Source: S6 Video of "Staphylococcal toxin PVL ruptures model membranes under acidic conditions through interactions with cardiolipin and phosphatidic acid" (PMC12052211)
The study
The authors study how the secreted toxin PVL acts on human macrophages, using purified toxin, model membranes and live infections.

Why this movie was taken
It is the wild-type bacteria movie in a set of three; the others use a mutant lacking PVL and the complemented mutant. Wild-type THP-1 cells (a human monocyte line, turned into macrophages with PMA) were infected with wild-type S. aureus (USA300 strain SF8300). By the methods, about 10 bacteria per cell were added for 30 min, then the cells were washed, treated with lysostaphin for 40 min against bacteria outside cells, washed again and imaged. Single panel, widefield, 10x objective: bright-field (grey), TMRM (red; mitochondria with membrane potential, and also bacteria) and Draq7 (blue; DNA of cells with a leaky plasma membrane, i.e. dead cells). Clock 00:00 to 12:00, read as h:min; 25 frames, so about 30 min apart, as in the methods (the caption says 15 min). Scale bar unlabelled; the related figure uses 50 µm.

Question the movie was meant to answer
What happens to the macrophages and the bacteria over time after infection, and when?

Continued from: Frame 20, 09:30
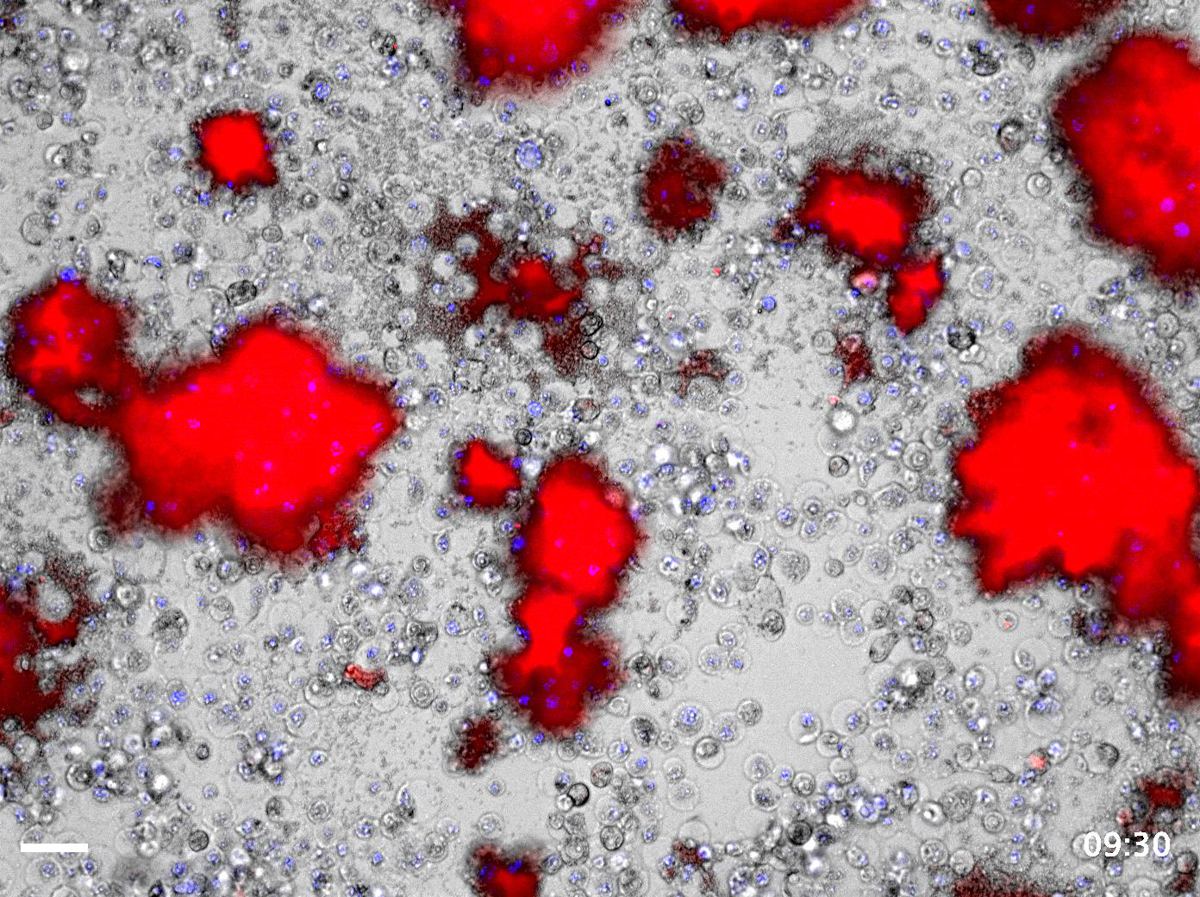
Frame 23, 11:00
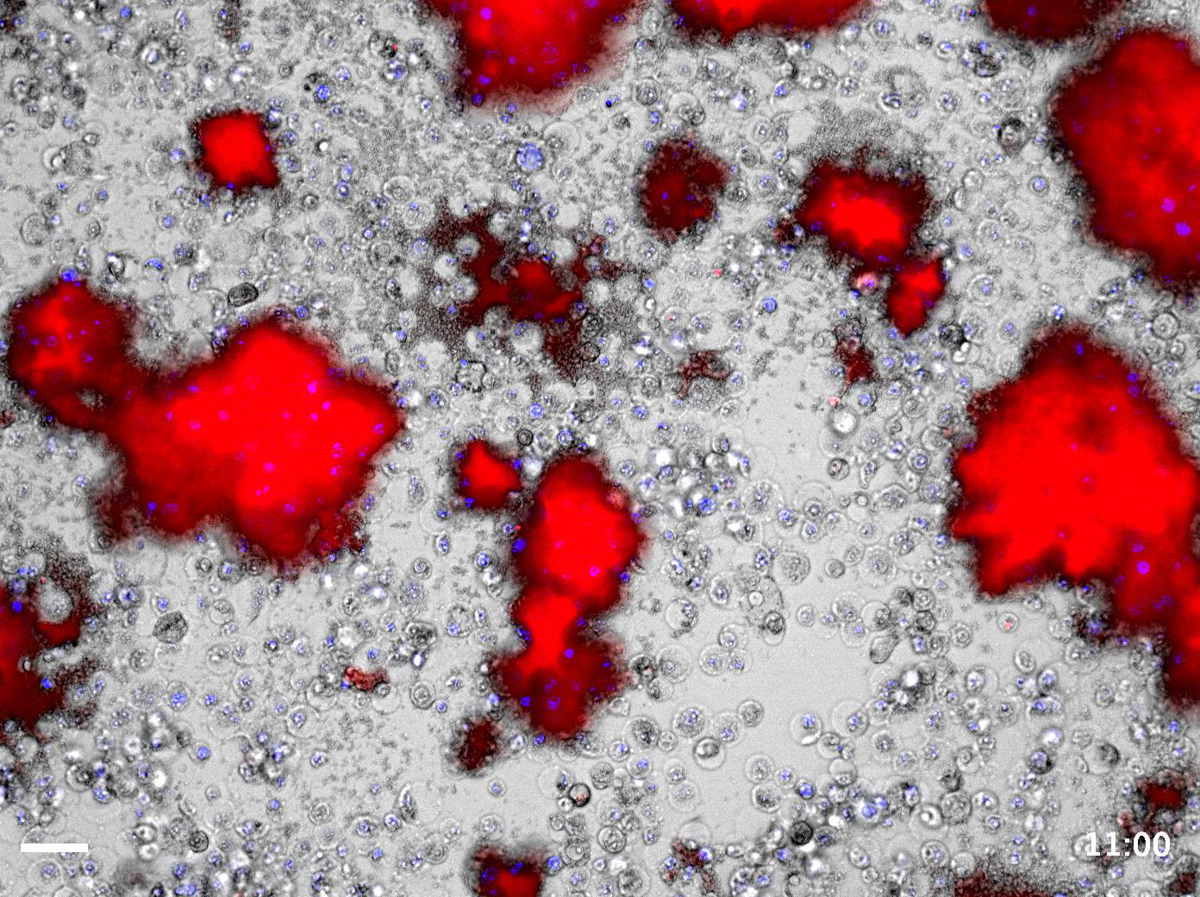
The system has reached a plateau: *S. aureus* persists on a dead macrophage layer with little further spread. Most colonies keep their outlines; the second edge colony gains about a sixth in area and a few dim rims creep outward. TMRM declines gently in the first edge colony, the core of the burst-derived patch and parts of the largest colonies. Nutrient limitation or entry into stationary phase, with lower bacterial membrane potential, would explain both changes, though dye depletion or bleaching could also dim TMRM.

A few Draq7-positive nuclei become visible inside one of the largest colonies. They may be trapped corpses unmasked as TMRM or colony thickness changes, so they are not clear evidence of new deaths.

The last living macrophages are failing while the ghosts around them stay in place. A rounded cell that kept TMRM through 09:30 loses it abruptly by 10:00 and turns grainy, without a clear new Draq7 signal, so mitochondrial collapse is better supported than leakage. In the same half hour, its elongated neighbour withdraws its long process and rounds up, which fits a late injury to a cell that was still alive. A few other dark, sharply outlined cells fade or disappear. No macrophage recovers. The weakly labelled grains and clumps between ghosts increase only slightly, so bacterial expansion there also appears to be slowing.

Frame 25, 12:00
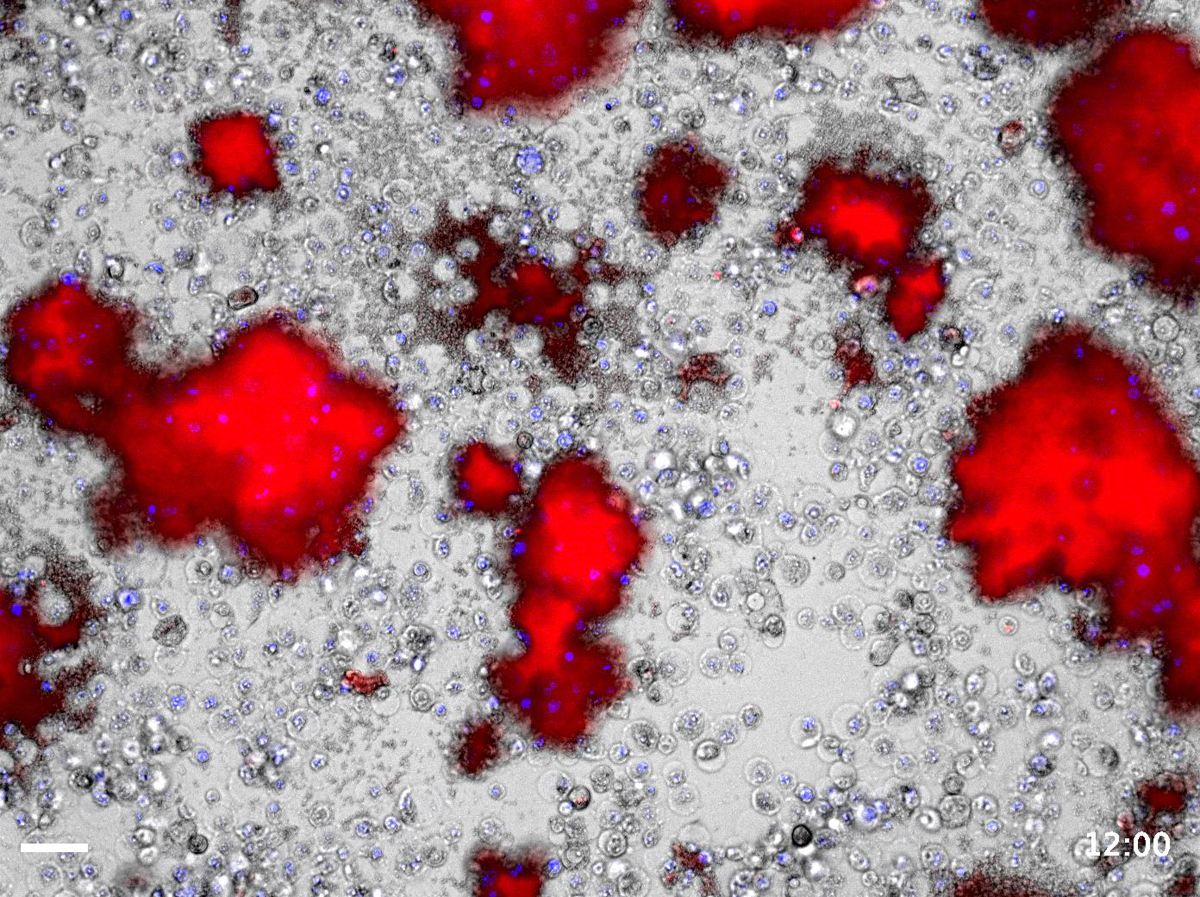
The system stays at its plateau: *S. aureus* colonies occupy a dead macrophage layer, and their outlines barely change. TMRM keeps falling, most clearly in the two edge colonies, which were saturated earlier. This favours bacteria losing membrane potential as nutrients or oxygen run down, but dye depletion or bleaching remains possible.

Activity continues on a small scale. At least three isolated host cells or remnants gain TMRM by 12:00, and they probably differ. A Draq7-positive remnant beside a colony brightens mainly after 11:30; a leaky cell should not regain mitochondrial potential, so bacteria growing late in or on it are more likely. In a second remnant, the TMRM appears in a dark, grainy patch, which also suggests bacteria. The third is a dark, sharply outlined cell near a large colony that still excludes Draq7 and gains TMRM more gradually from about 11:00. It may be a surviving macrophage taking up dye released by dimming colonies, or one in which bacteria are now growing; the leakage argument does not apply to it.

Over 12 hours, scattered deaths and local outgrowth preceded the lysis of most macrophages around 05:00–06:30, and the bacteria outlasted nearly all of them. This movie alone cannot assign that killing to PVL; the mutant and complemented strain must test it.

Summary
Macrophages engulf *S. aureus* to kill it, but here some bacteria survive, multiply and outlast nearly all their hosts. At 00:00 most cells exclude Draq7 and many retain TMRM. Scattered cells become leaky by 01:30, followed by clustered deaths and compact, TMRM-bright bacterial masses by 02:30–03:00. Between 03:00 and 04:30 the bacteria outgrow single hosts and form open colonies, some arising in clusters that were already dead. TMRM fades across the field by 05:00, and macrophages then lyse, mainly between 05:00 and 06:30, leaving swollen ghosts with stained nuclei, even far from colonies. This probably reflects secreted toxin accumulating in the shared medium, including but not demonstrably PVL; pyroptosis or hidden intracellular bacteria could contribute. Killing is essentially finished by 08:00. Draq7 then fades although no cell recovers, so it stops tracking death; nuclei stained early held their signal for hours first, which favours DNA loss or dye sharing over bleaching. Colony spread slows after 06:30 and nearly stops by 09:30–12:00, except for one edge colony, while TMRM declines, probably as nutrients or oxygen run down, with dye depletion or bleaching as alternatives.

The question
The movie answers what happens, and when, clearly at population level. Macrophages die locally by 03:00, then mostly between 05:00 and 06:30; bacterial growth is visible by 02:30–03:00, open colonies by 04:30, and a plateau by about 09:30. The frames at 03:00, 05:30, 06:30 and 09:30 show this best. It answers mechanism only partly. At 10x, individual intracellular bacteria cannot be resolved, and TMRM labels both mitochondria and bacteria, so the order of bacterial growth, depolarization and lysis within one cell mostly stays uncertain. The companion movies help but do not settle PVL's part. With the mutant, the same field-wide lysis still occurs, with Draq7-positive cells peaking near 07:30 instead of 06:00–06:30, and fewer colonies form; with the complemented strain it peaks near 05:00 with more colonies. PVL is therefore not required for the eventual killing but may hasten it. With one field per strain, unequal bacterial loads could explain the same shift.

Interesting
1. Some clusters die by 03:00 with little visible bacterial mass, then grow colonies by 04:30. One mass instead grows within a single rounded outline from 03:00 to 05:00, overlaps Draq7 from about 03:30, and bursts by 05:30, so a host can leak long before it releases its bacteria. A few intracellular bacteria may kill before extensive replication, and corpses may then feed growth. Moderately confident in the order, less in the cause. Test: constitutive fluorescent bacteria, high-resolution tracking and a PVL-promoter reporter.

2. Weakly TMRM-labelled grains spread between ghosts from 06:30 while bright colonies persist. They may be dispersed bacteria with low potential or little dye, mixed with debris. Low to moderate confidence. Test: constitutive GFP bacteria, a viability dye and a second potential probe.

3. A few dark, sharply outlined macrophages still exclude Draq7 at 06:30, after most have lysed; one keeps TMRM until 09:30 and another still excludes Draq7 at 12:00. They may carry less C5a receptor, be less susceptible to other toxins or pyroptosis, or have received less toxin. Confident that they persist, uncertain why. Test: C5aR1 staining before infection with single-cell tracking, and purified PVL on sorted receptor-high and receptor-low cells.

